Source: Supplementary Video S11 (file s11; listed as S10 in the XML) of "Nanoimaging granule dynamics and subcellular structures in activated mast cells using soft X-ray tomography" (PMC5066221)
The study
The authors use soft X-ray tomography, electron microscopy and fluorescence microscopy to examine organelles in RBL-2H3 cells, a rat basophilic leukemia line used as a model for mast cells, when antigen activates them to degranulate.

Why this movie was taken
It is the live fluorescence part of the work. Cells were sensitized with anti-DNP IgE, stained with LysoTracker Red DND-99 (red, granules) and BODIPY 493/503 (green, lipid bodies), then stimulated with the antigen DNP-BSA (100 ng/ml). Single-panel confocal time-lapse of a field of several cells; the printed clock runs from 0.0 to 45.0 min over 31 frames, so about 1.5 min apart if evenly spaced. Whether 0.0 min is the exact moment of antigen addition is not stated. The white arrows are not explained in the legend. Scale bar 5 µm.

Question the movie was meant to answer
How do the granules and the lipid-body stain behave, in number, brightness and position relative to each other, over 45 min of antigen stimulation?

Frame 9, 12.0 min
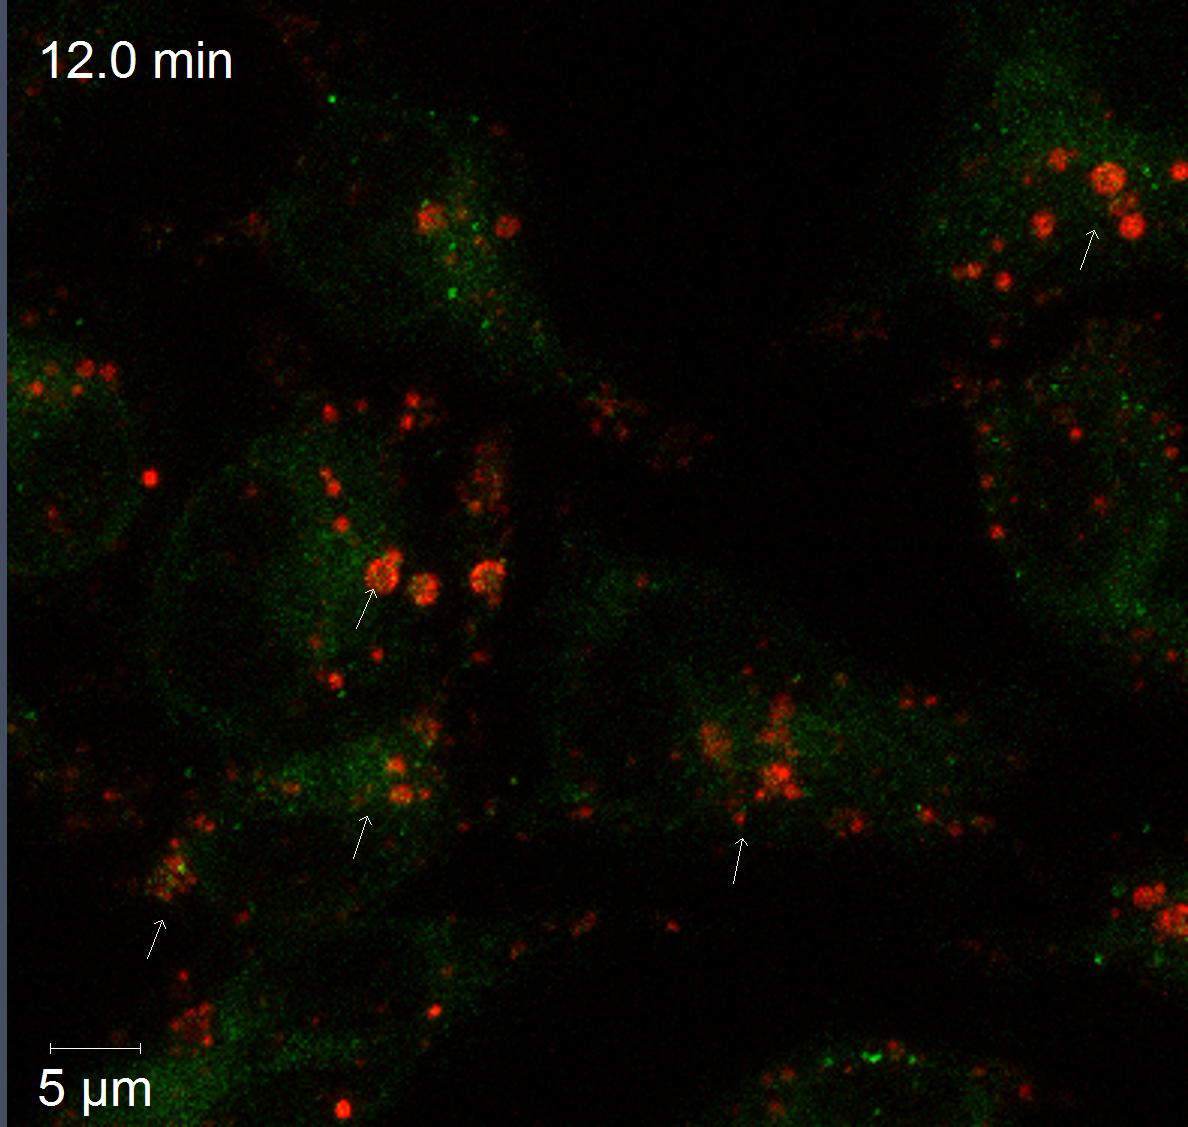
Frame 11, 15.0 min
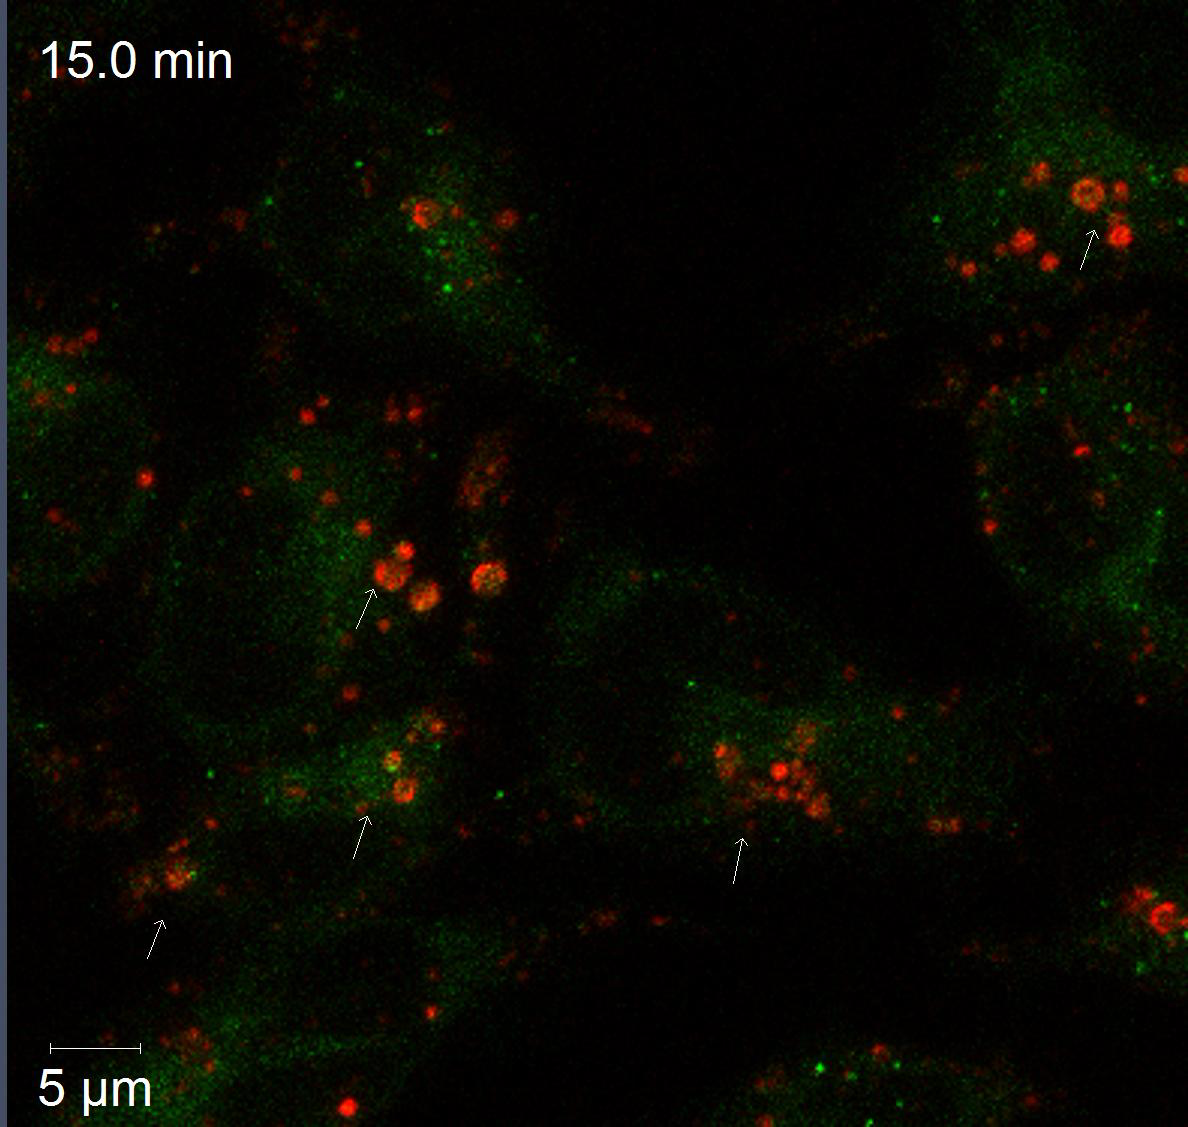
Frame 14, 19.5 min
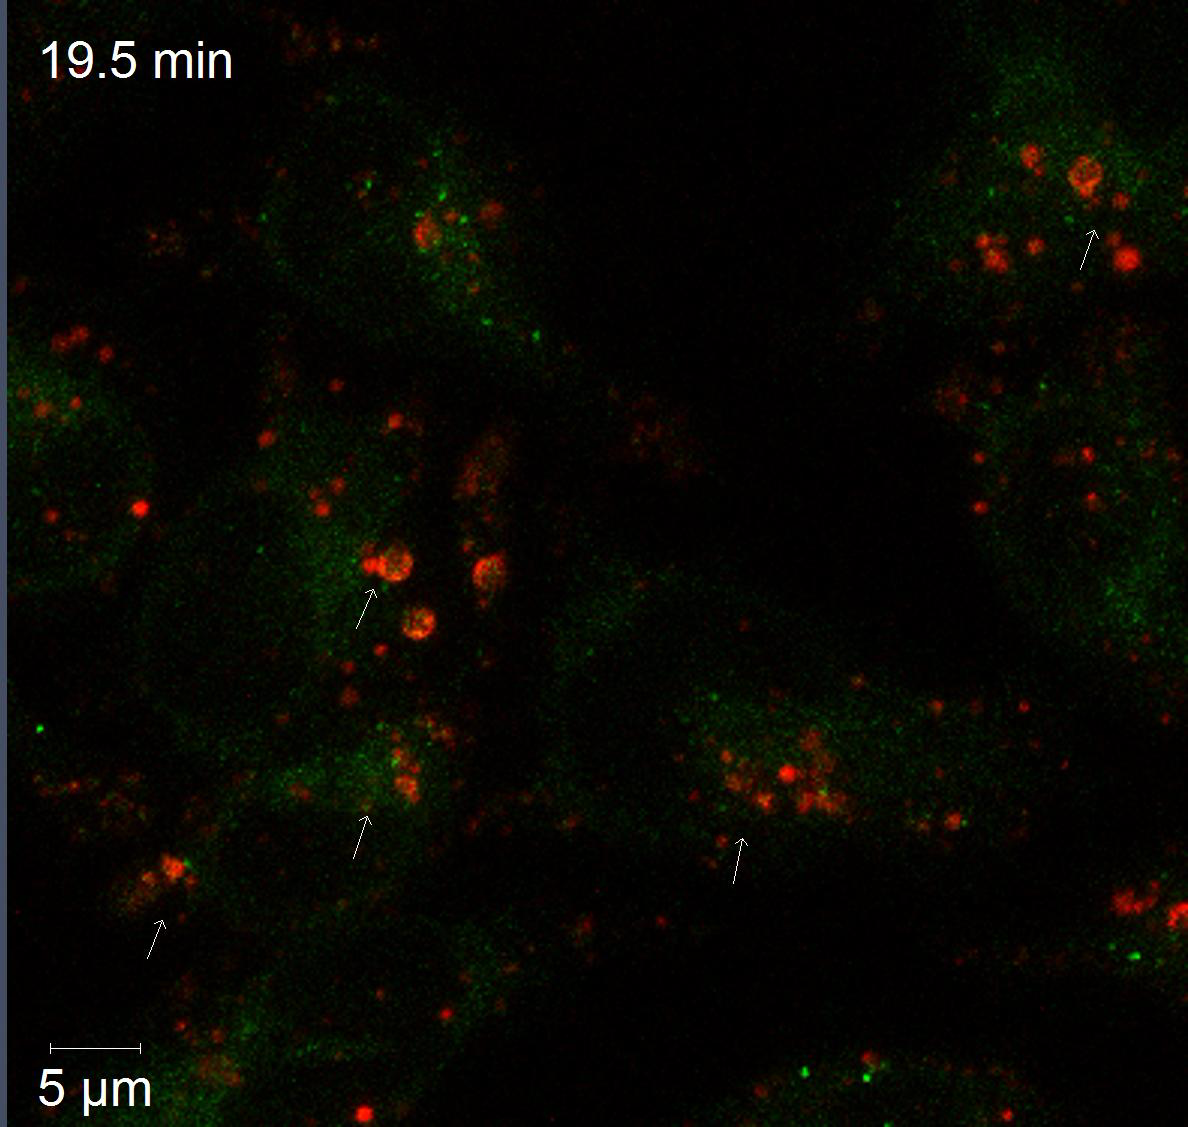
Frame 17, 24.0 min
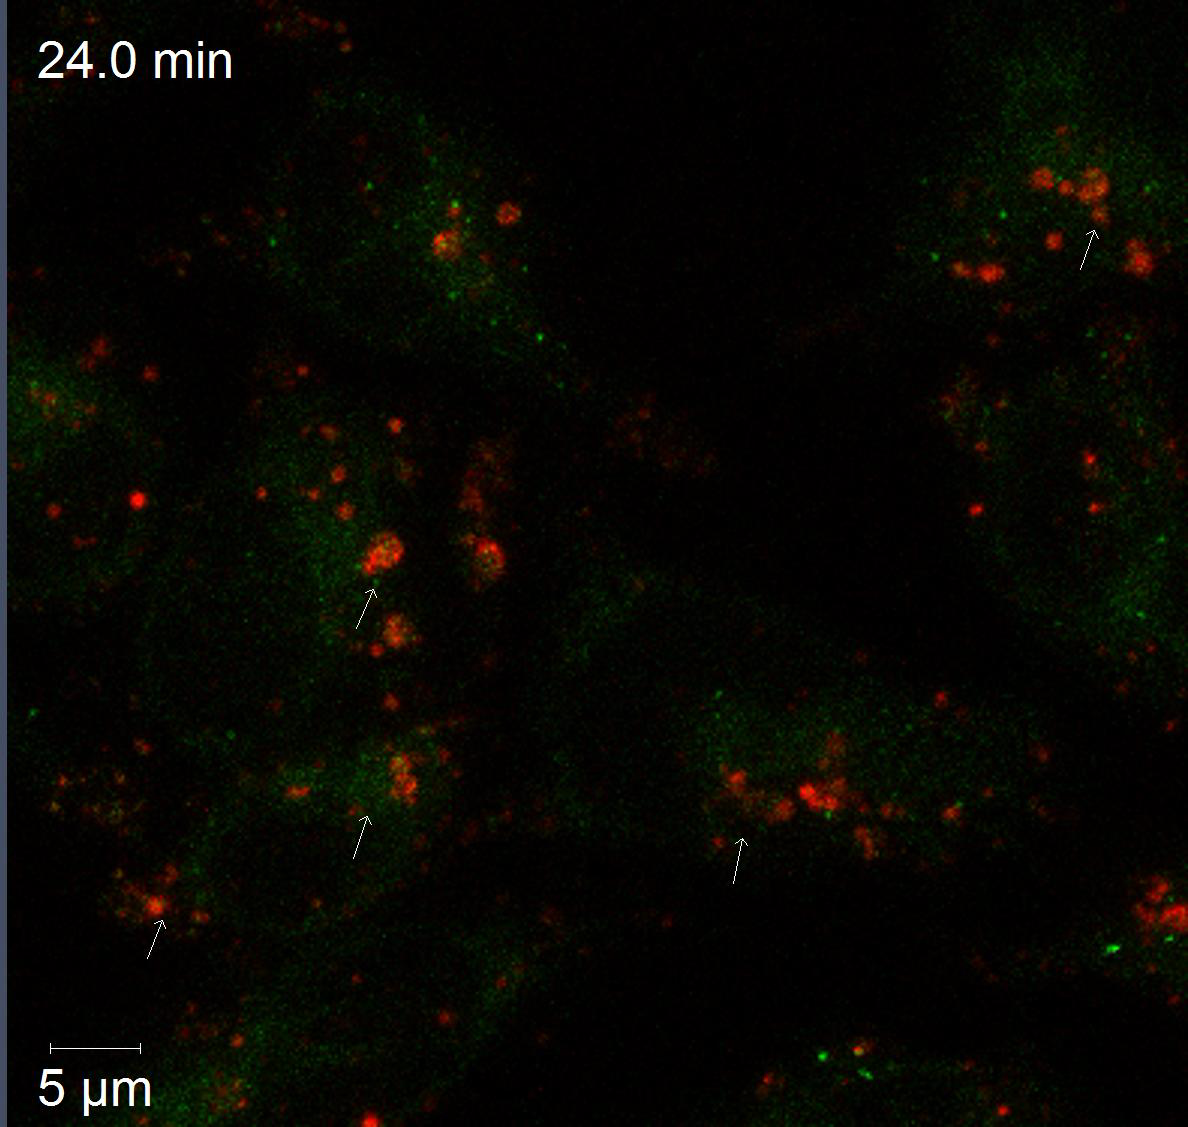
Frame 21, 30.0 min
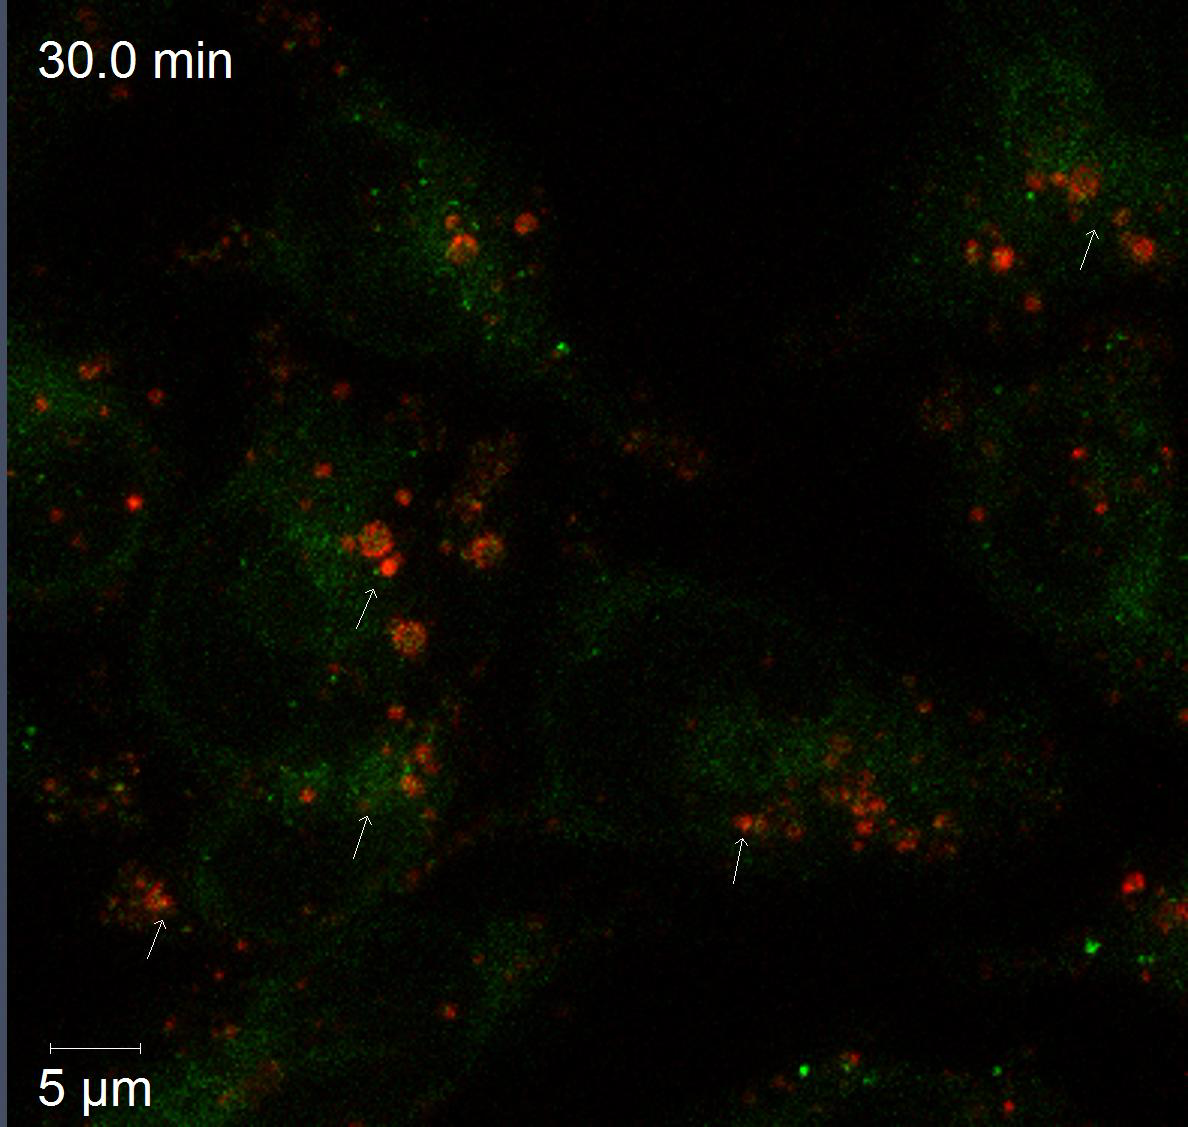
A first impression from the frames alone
Large granules gain BODIPY relative to LysoTracker while keeping their size and outline. The large granules start almost purely LysoTracker-positive. From about 12-15 min they carry BODIPY speckle, and by the end their rims and interiors are strongly mixed. The brightest small granules stay LysoTracker-dominated, so simple bleed-through from LysoTracker is unlikely. Mast-cell granules are known to be secretory lysosomes that can hold internal membranes, and lysosomes can take in lipid droplets. The shift could therefore be lipid or internal-membrane delivery during activation (lipophagy-like or multivesicular remodelling), or partial loss of acidity in the larger granules. Slow dye partitioning is the ordinary alternative.

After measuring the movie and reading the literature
Granules turn orange as whole cell greens
Large acidic granules turn from red to orange because their red dye roughly halves while their green signal, present from the first frame, changes roughly in step with a doubling of green across the cell, so special lipid delivery to them is not shown.

No unstimulated field, single-dye control or pH probe exists for this movie, so the cause of the colour change cannot be tested here.

Mast-cell granules are acidic, lysosome-like compartments that LysoTracker Red marks; BODIPY 493/503 is meant to mark neutral lipid. The first reader saw large granules turn orange after about 12-15 min and proposed lipid or membrane delivery.

The colour change is seen. The green/red ratio rises in 4 of 4 tracked large granules (1.8-3.5 fold) and in 5 of 5 red-positive regions (2.2-3.6 fold). But the start was misread. The green channel alone shows discs over the large granules in frame 1, hidden in the merge by strong red.

Two things then happen. Red falls in 4 of 4 tracked granules to 0.30-0.53 of its start. Green also rises, but how much depends on the measure: background-subtracted green shows no significant trend in any of the four, while raw green rises 1.6-2.2 fold in all four and green excess rises in 5 of 5 regions. I therefore do not claim that red loss dominates. What argues against special delivery is that green around the regions rises too, 1.8-2.6 fold; granule gain divided by surrounding gain is 0.79-1.17.

Specificity to large granules is also not supported. Pooled detections in all four size classes shift 2.7-3.2 fold. This is not proven granule by granule: linked tracks were short, only 2 were large, and the ratio rose in 27 of 51. Large granules do start with a higher ratio (6 against 78 detections, p=0.011), with clipping as a caveat.

I put about 70% on an ordinary two-dye change: LysoTracker fading over green that rises with the whole cell. Whether red is lost by bleaching, washout or acidity, and whether the cell-wide green is dye redistribution or lipid, is untested. A general lipid increase reaching granules remains possible (20%). Constant bleed-through alone is excluded by the changing ratio.

The paper reports droplets gathering around granules, and Fig. 5A-C shows a similar red-to-yellow change, unmeasured. Fig. 6 shows vesicles with lipid droplets, so lipid entry is plausible, but this movie does not show it. The nearest opened paper, PMC11530801, finds with the same two dyes that BODIPY labels lysosome-related organelles in worms. What is left as new is an uncontrolled time course in stimulated mast cells from one field.

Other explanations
These overlap and are not exclusive.
1. Granule acidity loss as the main cause of red fall: 25%. For: LysoTracker depends on pH and cells were activated. Against: no pH probe or unstimulated field; bleaching or washout suffices.
2. Real lipid or membrane gain in granules as part of a cell-wide lipid response: 20%. For: green excess rises in 5 of 5 regions; droplets counted 23 to 69 (frames 1, 31); the paper shows lipid bodies in vesicles. Against: gain matches surroundings; no droplet entry was followed.
3. Delivery specific to large granules (the reader's reading): 5%. Against: pooled shifts are alike in 4 of 4 classes and green is present at frame 1. For: the linked-track test could not check large granules (2 tracks).
4. LysoTracker Red turning into a green product: 10%. Known to me from memory only; not found. Against: green rises in the surroundings too, and A's subtracted green fell as red fell.
5. Constant bleed-through alone: <5%; it predicts a constant ratio. It may explain part of the small-granule frame-1 green (about 0.06).
6. Codec or display artefact alone: <5%; empty-area green is stable and displaced controls are near zero. Gain and focus changes inside cells are not excluded.

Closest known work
Nearest: PMC11530801 (opened in passages). Same two dyes (BODIPY 493/503, LysoTracker Red DND-99); BODIPY labels LysoTracker-positive lysosome-related organelles as well as droplets. Differs: C. elegans, lifetime imaging, no activation or 45-min ratio course. Left as new: only the time course in stimulated RBL-2H3 granules, without controls.
PMC3004847 (opened in passages): a BODIPY fatty acid analogue labels lysosome-related organelles that are not fat stores; different dye, worm.
PMC7254985 (opened in passages): LysoTracker Red bleaches and depends on lysosomal pH; HeLa, no BODIPY.
PMC4532411 (opened in passages): lipid bodies in RBL-2H3 after insulin; no granule ratio in the passages.
PMC4800307 (opened in passages): mast-cell granules by negative contrast; no dye ratio in the passages.
PMC5584528 (search result only): raising granule pH swells mast-cell granules.
PMC5066221 (source): droplets gather around granules; no ratio.

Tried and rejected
My first claim that red loss is the main cause was withdrawn: it holds with subtraction in most tracked granules but not raw or by region. First automatic tracking lost A and D and was replaced by waypoints; core/rim ratios were too noisy. Linking small granules gave short tracks (median 7 frames) and no ratio rise (27 of 51), so size-independence stays a pooled result. Steady red in one bright spot was rejected as evidence against bleaching because of clipping. Photoconversion searches found nothing relevant.

